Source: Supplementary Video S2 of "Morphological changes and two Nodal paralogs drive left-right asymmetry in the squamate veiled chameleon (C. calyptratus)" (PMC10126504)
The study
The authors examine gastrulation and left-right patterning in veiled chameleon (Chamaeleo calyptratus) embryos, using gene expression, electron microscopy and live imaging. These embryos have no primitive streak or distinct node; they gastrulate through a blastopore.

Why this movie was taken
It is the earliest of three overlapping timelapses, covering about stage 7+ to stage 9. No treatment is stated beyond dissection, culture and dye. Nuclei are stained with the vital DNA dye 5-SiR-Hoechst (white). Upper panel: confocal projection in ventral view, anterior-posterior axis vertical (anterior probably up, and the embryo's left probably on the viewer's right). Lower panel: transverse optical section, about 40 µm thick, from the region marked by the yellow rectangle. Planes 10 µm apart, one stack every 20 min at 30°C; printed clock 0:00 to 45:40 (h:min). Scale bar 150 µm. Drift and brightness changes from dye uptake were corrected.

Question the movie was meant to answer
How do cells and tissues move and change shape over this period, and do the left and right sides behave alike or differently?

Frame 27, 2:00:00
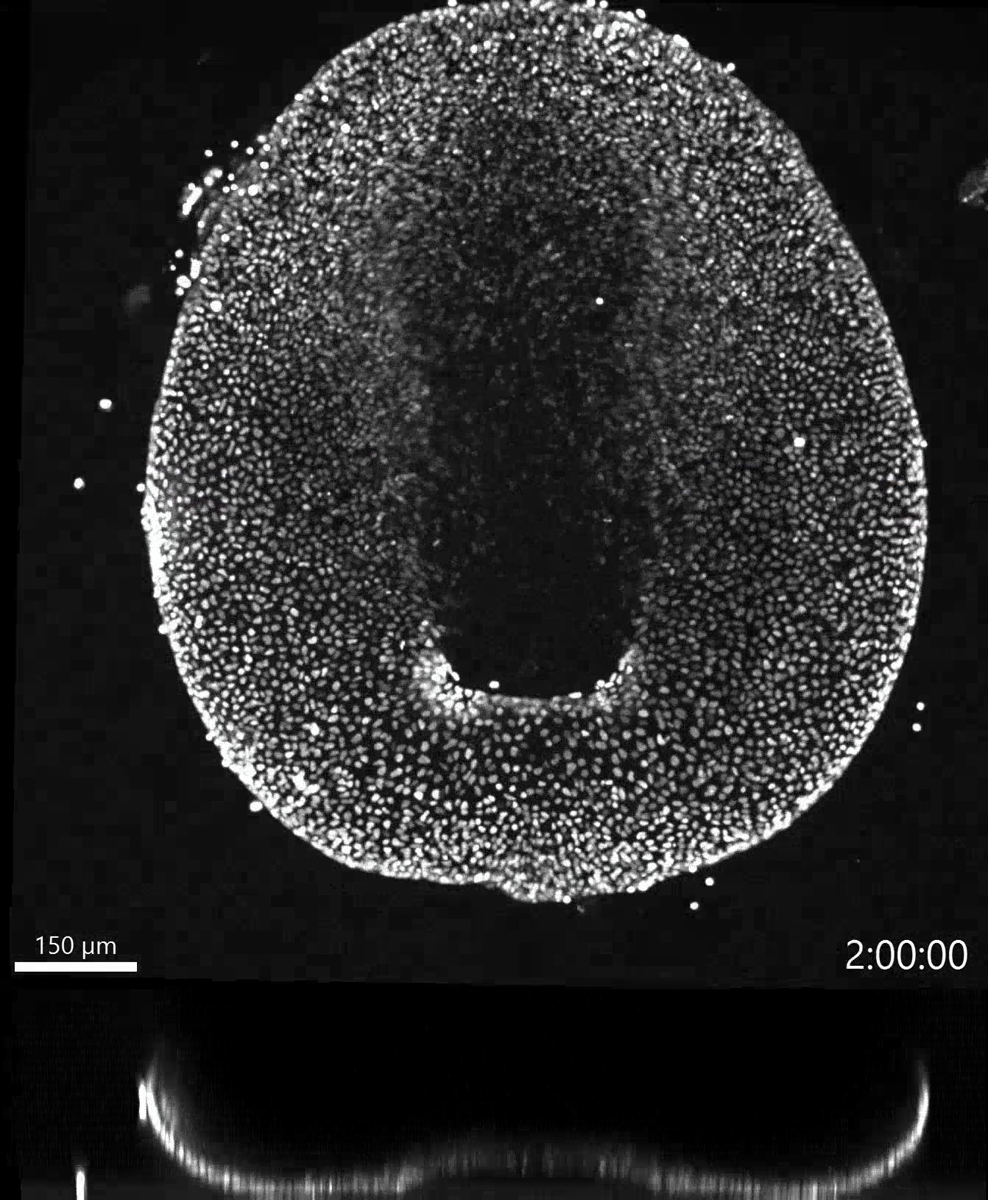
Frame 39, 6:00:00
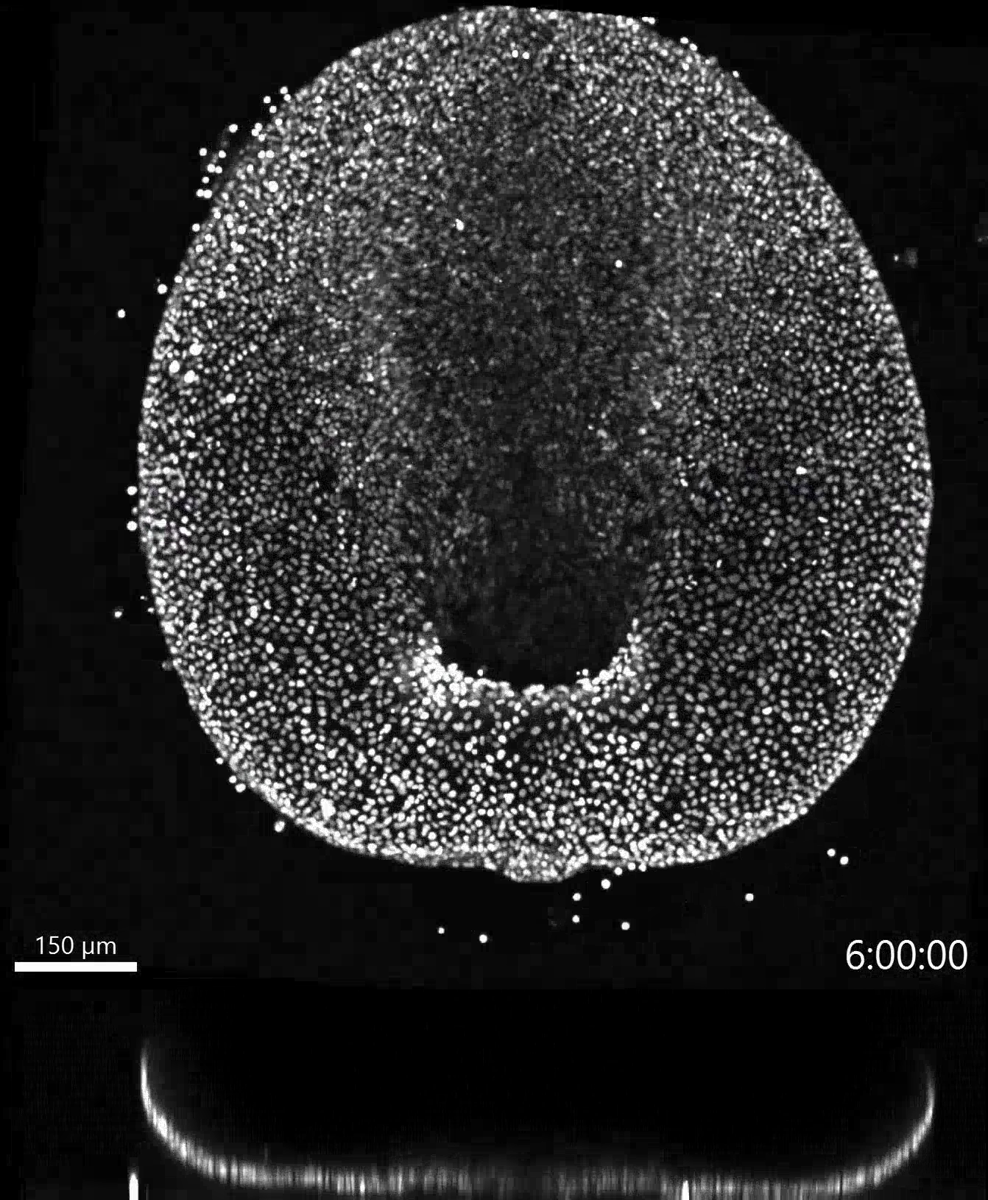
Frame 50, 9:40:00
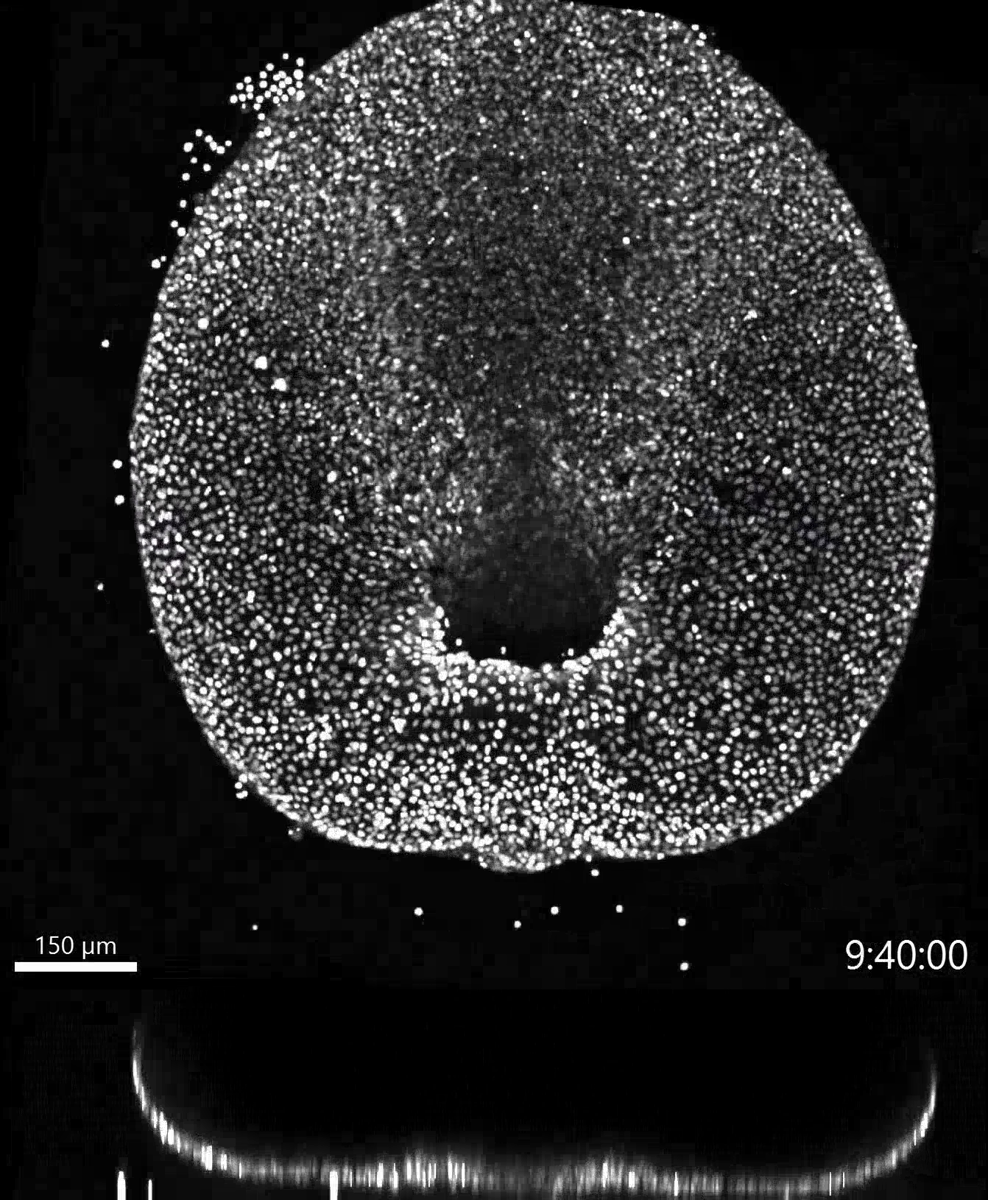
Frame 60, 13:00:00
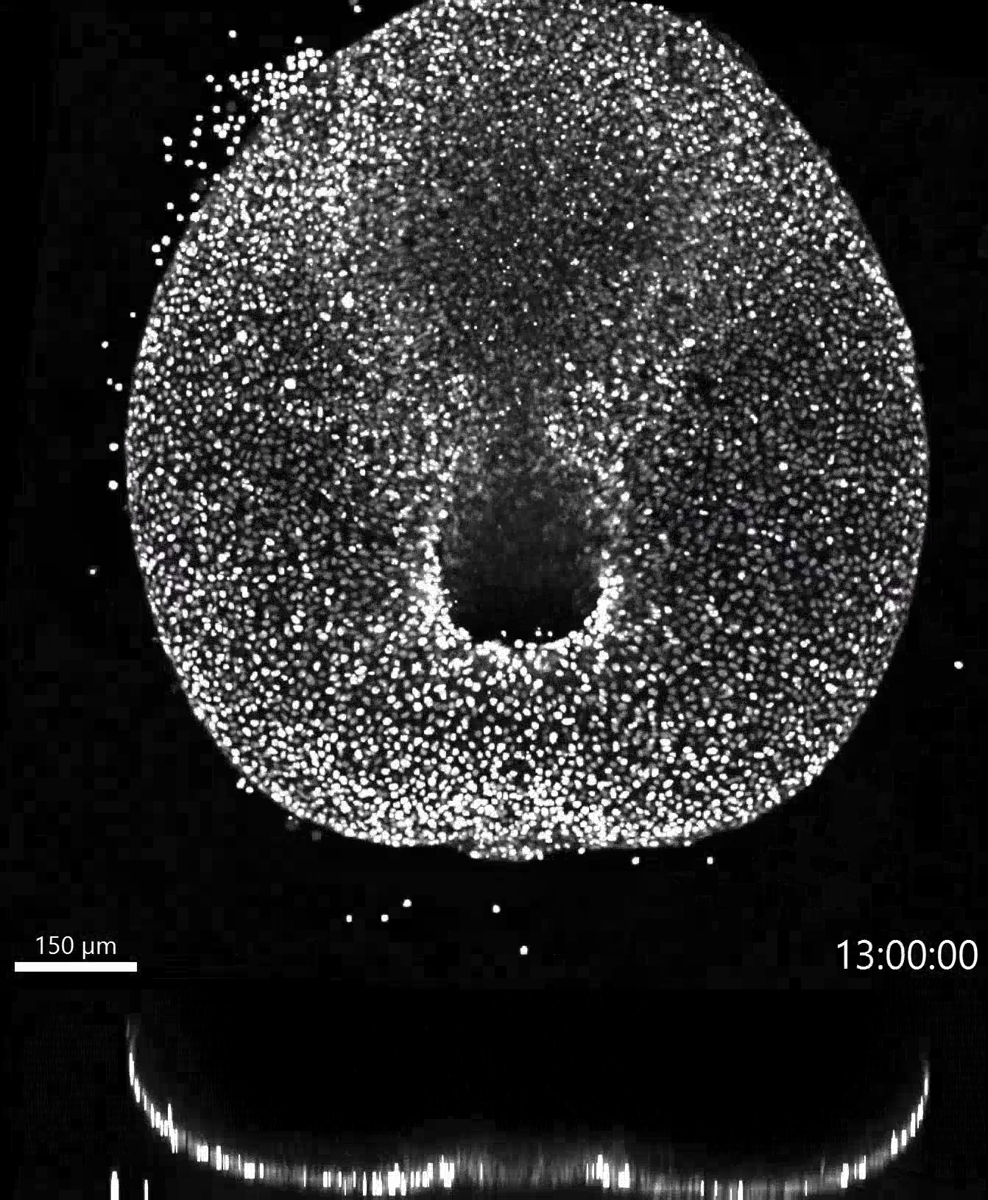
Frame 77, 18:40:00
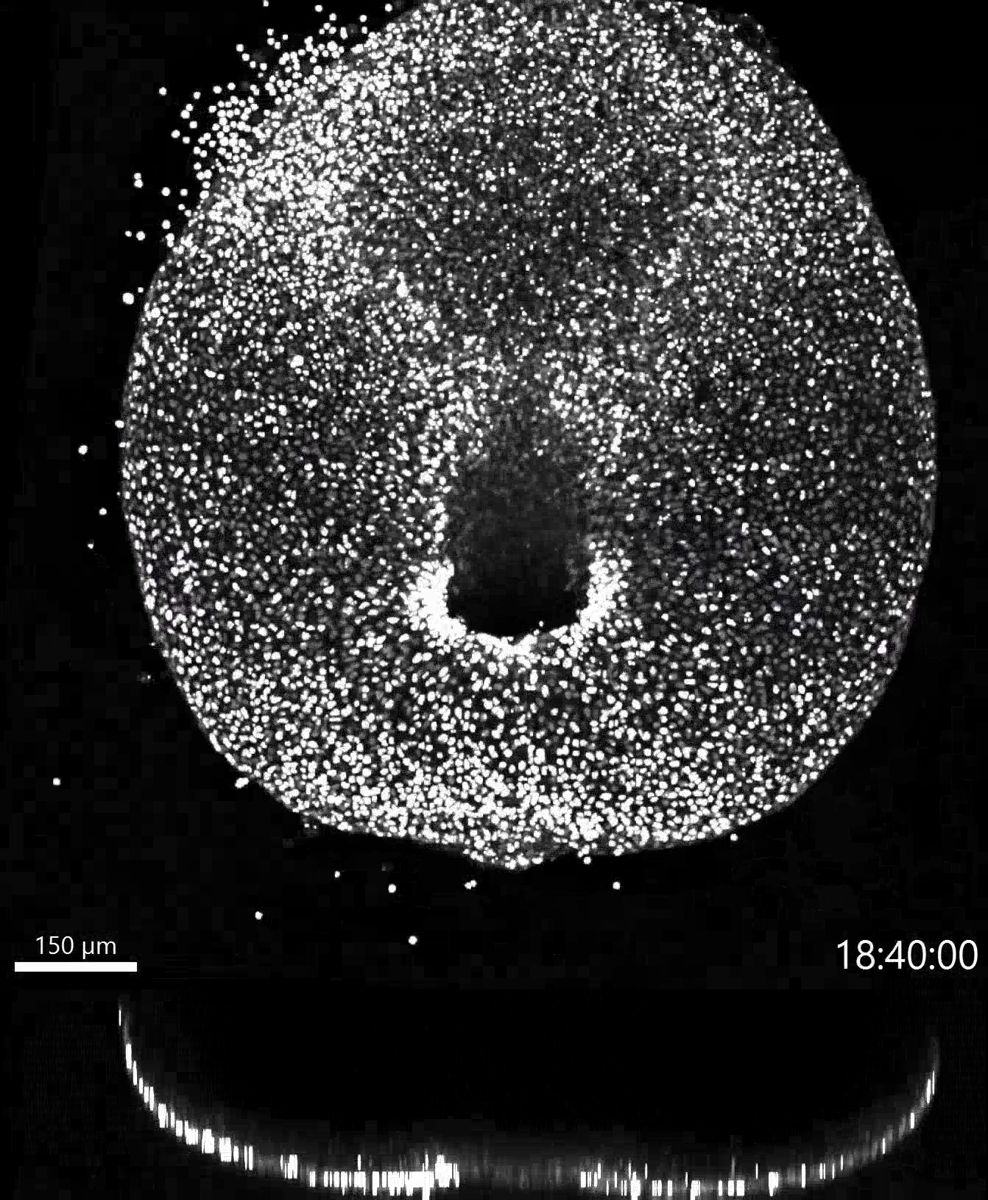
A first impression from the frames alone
No left-right dominance in bulk tissue flow for about 40 h. Seen: both lips and both flanks change together, and the edge that moves slightly more switches sides between intervals. The earlier notes put residual left-right differences near 2 µm/h against a shear of more than 10 µm/h. Known: in chick, paired flow becomes stronger on the right and displaces cells at the node. Inference: a chick-like large asymmetric movement is unlikely in the ventral layer seen here before about stage 9. One embryo and a flat projection limit this.

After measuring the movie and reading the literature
Chameleon gastrulation flow is nearly mirror-symmetric
In the one cultured chameleon embryo filmed at this stage, the two sheets of cells swirling on either side of the midline moved at nearly the same speed for about 40 hours, without a large lasting winner, though small left-sided biases cannot be ruled out.

First, what could not be tested: only one embryo was filmed at this stage, the movie is a projection without depth, and the authors' registration removed whole-disc rotation.

The first reader saw both sides of a gastrulating chameleon embryo move together for about 40 h and inferred that a large chick-like asymmetric movement is unlikely. I measured displacement between all frames and compared mirror positions. The flow is a pair of counter-rotating swirls, forward along the midline and back along the flanks, with mirror correlation 0.90-0.99 in 7 of 7 windows. The pooled embryo-left to embryo-right speed ratio after frame 60 is 1.01 [0.91-1.07]; only 2 of 7 windows depart from 1, and in opposite directions. A synthetic 15% bias would be seen in the pooled data; 5-10% would not. The same method finds unequal flanks in the older Video 3 and Video 4 embryos, but on opposite sides, so that shows sensitivity and not a biological side.

Several measurements weaken the claim. Flow exceeds 10 um/h only in the first 6 h. In the central field the sides do not alternate cleanly: the corrected ratio is 1.00-1.12, never right-faster, though clear of 1 in just 1 of 7 windows. The midline creeps towards embryo-left at about 0.5 [0.12-0.85] um/h after frame 60, mostly in frames 75-92; relative to the flanks it is positive in 5 of 5 windows and clear of zero in 3. Yet late midline speed reverses at three of four heights, lip results depend on the box, and Video 3 shows the opposite sign in frames 50-95. I treat the creep as a lead only.

The chick comparison merges two events: bulk flow that becomes slightly right-dominant, in 4 of 4 control embryos, and a later local turning at the node. Lasting large dominance is unlikely here; a slight one cannot be excluded from one embryo. Local turning at the blastopore was zero within error in 6 of 7 windows. Video 3 turned in the chick sense in 4 of 6 windows, but Video 4 was mixed.

The paper already says polonaise movement is visible and that no morphological asymmetry is apparent at stages 7-8 (Figure 7); Supplementary Figure S6 shows fixed tissue only. Flow balance is not measured there. Figure 5 calls this movie's end stage 10.

Verdict: a real but mostly expected near-null from one embryo. Cause, deeper layers and generality are untested.

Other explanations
(a) Small real bias towards embryo-left at the midline, 30%. For: midline minus flanks positive in 5 of 5 windows after frame 60, 3 of 5 clear of zero. Against: depends on frame of reference and height; one explant clipped lower left and shedding cells upper left; in Video 3 the same measure is opposite in frames 50-95 (-1.5 and -1.8 um/h).
(b) Modest chick-like right dominance hidden by n=1 and registration, 10%. For: frames 113-131 right-faster, 0.88 [0.80-0.96]; chick effect is called slight. Against: not persistent to 148, central field never right-faster.
(c) Asymmetric deeper layer not seen in projection: untestable, about 30%, not exclusive.
(d) Symmetry manufactured by rigid registration: it cannot erase unequal strain or local rotation; 5%.
(e) Tilt: the transverse panel has embryo-left about 20 um lower at 300 um for most of the movie, opposite to the paper's dorsal shift of the left side, until it fades or reverses at frames 153-158. Slow change, so probably little flow bias.

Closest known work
Nearest: PMC11831138 (opened), chick: PIV of polonaise flow; similar sides at first, right-dominant late in 4 of 4 controls, described as 'slightly' higher. Same: method and paired swirls. Different: chameleon, no lasting right dominance, 1 embryo.
PMC10126504 (source, opened): polonaise and early symmetry judged by eye.
PMC12504268 (review, opened in passages): cites Gros 2009 and Cui 2009 for counterclockwise/leftward cell movement at the chick node, a separate local event.
PMC11087055 (not opened, abstract only): chick polonaise can be uncoupled from the streak.
Left as new: only the measured left-right balance of this flow in one reptile embryo.

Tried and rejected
Lip-edge contours (contaminated by the dark strip and debris). Strip centre by mirror correlation: apparent 32 um leftward shift discarded, row scatter 20-40 px. Peak vorticity after frame 78 (taken over by shedding cells). Dorsal rise of the left side: not resolved. Free-axis antisymmetric energy as a stand-alone test (insensitive). Chick-style area fraction (changes with one grid column). Late blastopore turning as a general finding: a 0.3 deg/h injection was recovered as 0.28, but Video 4 does not repeat Video 3.

